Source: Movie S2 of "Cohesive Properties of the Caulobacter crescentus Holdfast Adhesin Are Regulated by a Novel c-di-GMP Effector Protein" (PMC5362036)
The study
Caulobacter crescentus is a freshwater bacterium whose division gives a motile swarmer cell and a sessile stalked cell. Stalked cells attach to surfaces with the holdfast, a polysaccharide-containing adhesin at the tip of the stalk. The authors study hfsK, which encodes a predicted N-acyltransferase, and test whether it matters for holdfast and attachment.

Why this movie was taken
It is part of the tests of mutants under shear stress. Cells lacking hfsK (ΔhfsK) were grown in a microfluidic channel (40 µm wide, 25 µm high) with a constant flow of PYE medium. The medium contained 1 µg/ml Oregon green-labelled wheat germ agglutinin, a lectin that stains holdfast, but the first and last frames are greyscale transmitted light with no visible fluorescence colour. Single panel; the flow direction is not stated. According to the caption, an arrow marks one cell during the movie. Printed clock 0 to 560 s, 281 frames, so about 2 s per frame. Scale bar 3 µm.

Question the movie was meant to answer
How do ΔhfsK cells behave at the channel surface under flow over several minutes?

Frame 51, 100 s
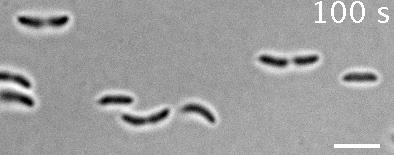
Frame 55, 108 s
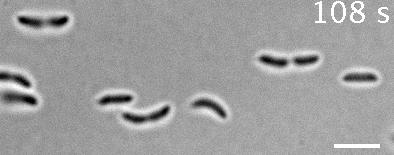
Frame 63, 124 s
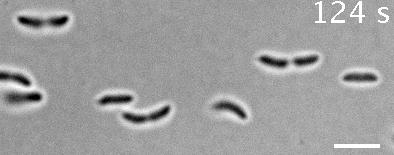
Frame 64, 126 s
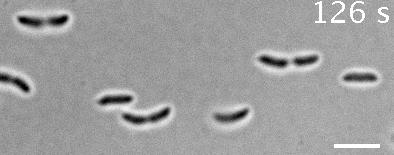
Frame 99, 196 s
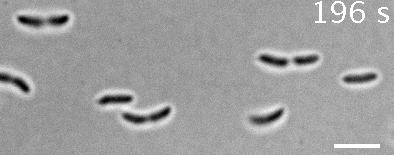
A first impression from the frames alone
An anchored cell repeatedly follows a distant creeper with a consistent sign, as if an unseen thread lies against its flank. Seen: the creeper passed between the short neighbour and the predivisional cell. The predivisional cell then shifts to the same side as the creeper twice (100-108 s and 124-126 s). It swings about 4° the opposite way when the creeper disappears (324-326 s), and the short neighbour turns slightly in the same step. The new heading largely persists to 560 s. Inference: a taut holdfast thread left along the creeper's path would lie on the predivisional cell's concave side. It would press harder as the creeper moves across that cell's side, less as it moves back, and not at all once slack. All three signs fit. If so, a bystander cell can report thread tension in unlabelled images, and one cell's adhesin can load another cell's anchor. No thread is visible, and n=1.

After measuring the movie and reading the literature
Bystander bacterium appears pushed aside by neighbour's thread
One bacterium stuck to a channel wall is pushed aside when another cell slides past, stays displaced for minutes while that cell hangs several micrometres downstream, and springs back when it is swept away, as if the slider's unseen sticky thread were pressing on it.

The two tests that would decide this cannot be run: the movie has no fluorescence, and no thread was cut. What follows rests on one bystander here and one in another movie.

Caulobacter lacking hfsK makes a holdfast that stretches into filaments under flow. One ΔhfsK cell slides between two attached cells and then hangs several micrometres downstream. The first reader proposed that the attached predivisional cell follows it through an unseen thread.

The movement is real in 3 of 3 named events: 2.4 px, 1.6 px, and 3.0 px (0.20 µm) with a 4.2° turn when the creeper vanishes at 326 s. Quiet stretches never exceed 0.36 px or 0.37°.

Tracking from the start adds the most telling point. The creeper pushed the cell sideways as it passed. Contact ended near 92 s, yet the cell stayed deflected until 324 s and then returned in one frame to about its original sideways position and heading. Between events its fast wobble follows the creeper's (r about 0.5), the short neighbour's more weakly, off-lane cells' not. Slower trends are shared by other cells and prove nothing.

One correction matters. A second crawler in the same lane, unmentioned by the first reader, disappears in exactly the 124-126 s step. That event is not independent, and agreement of sign at the first two events also holds for the left-edge cell. The 326 s release is unaffected.

Flow change fits less well. The predivisional cell is about 10 µm upstream, while a pair 3.5 µm from the creeper hardly moves, and loss of the arrowed cell leaves it unmoved. Yet a cell to the right does step at 326 s, so a local flow effect probably exists too.

A straight line from either of two assumed anchors to the creeper's rear cuts through the relaxed cell's arm at 5 of 5 times, although it just clears the deflected cell at two of them. No thread is visible.

In Movie S3 an upstream bystander jumps 4.6 px in the frame of visible rupture; 68 other frames give at most 0.76 px. But a cell beside the dangling one jumps as well, thread contact is unresolved, and no shared motion precedes rupture.

The paper reports trails, dangling cells and recoil, and shows filaments in Figs 2C and 5E, but no effect on bystanders in what I read. The nearest known result is coupling of suspended bacteria by unseen polymer (PMC5548916). New here is an anchored bystander held and released. Deflection and release are seen; the thread is inferred.

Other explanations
1. The creeper's filament was stuck to or tangled with PD or PD's own thread, rather than lying against it (about 15%). For: both are ΔhfsK cells; in S3 a thread leads to the bystander. Against: PD did not recoil upstream on release (x +0.5 px). Still adhesin coupling.
2. Hydrodynamic interaction or flow change (about 13%). For: RC stepped at 326 s, and in S3 the cell beside the dangling cell jumped and anticorrelates with it (-0.6). Against: PD is ~10 µm upstream yet moved most, TR1/TR2 ~3.5 µm away moved 0.1-0.2 px; loss of another cell at 458 s moved PD 0.0 px.
3. PD's own anchor shifted between resting positions (about 5%). Against: return near its pre-passage pose exactly at creeper loss.
4. Drift, focus or tracking artefact (about 2%). Against: static cells and null; common 294-300 s jitter excluded.
Separately, the second crawler may have triggered the 126 s step (about 50%) and contributed at 100-108 s; it cannot explain 326 s because it had gone. Its tip steps did not track PD's (-0.16).

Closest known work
Nearest: PMC5548916 (opened): optical tweezers show suspended bacteria coupled by unseen extracellular polymer, neighbours following a moved cell. Same: unseen polymer passes motion between separated cells. Differs: suspended cells, entangled network, no holdfast thread or anchored bystander.
PMC5362036 (source, opened): same mutant, filaments, elastic recoil; no effect on a third cell in the passages read.
PMC6581867 (opened): ΔhfsK swarmer cells walk against flow leaving holdfast trails; a low density was used so neighbours would not disturb divisions.
PMC8449245 (opened): Hirschia baltica ΔhfsH makes thread-like holdfast fibres; no bystander coupling in the passages read.
PMC4928115 (opened): breaking a neutrophil tether gives a microjump; the jumping cell owns the tether.
Left as new: a surface-anchored bystander held displaced and released by, apparently, another cell's adhesin thread.

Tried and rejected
Averaging ~90 frames to see the filament: nothing resolved. Slow-trend correlation: not specific, TR1 0.87, RC -0.91. 31-frame window: LC also correlates, so only faster windows used. Counting many creeper steps: only two qualify, both before 130 s, so sign agreement could not be tested independently. Crawler-tip steps against PD: -0.16. S3 pre-rupture shared motion: not found, segmentation noisy. Automatic S3 rupture pick at frame 56 was wrong; corrected to 101.

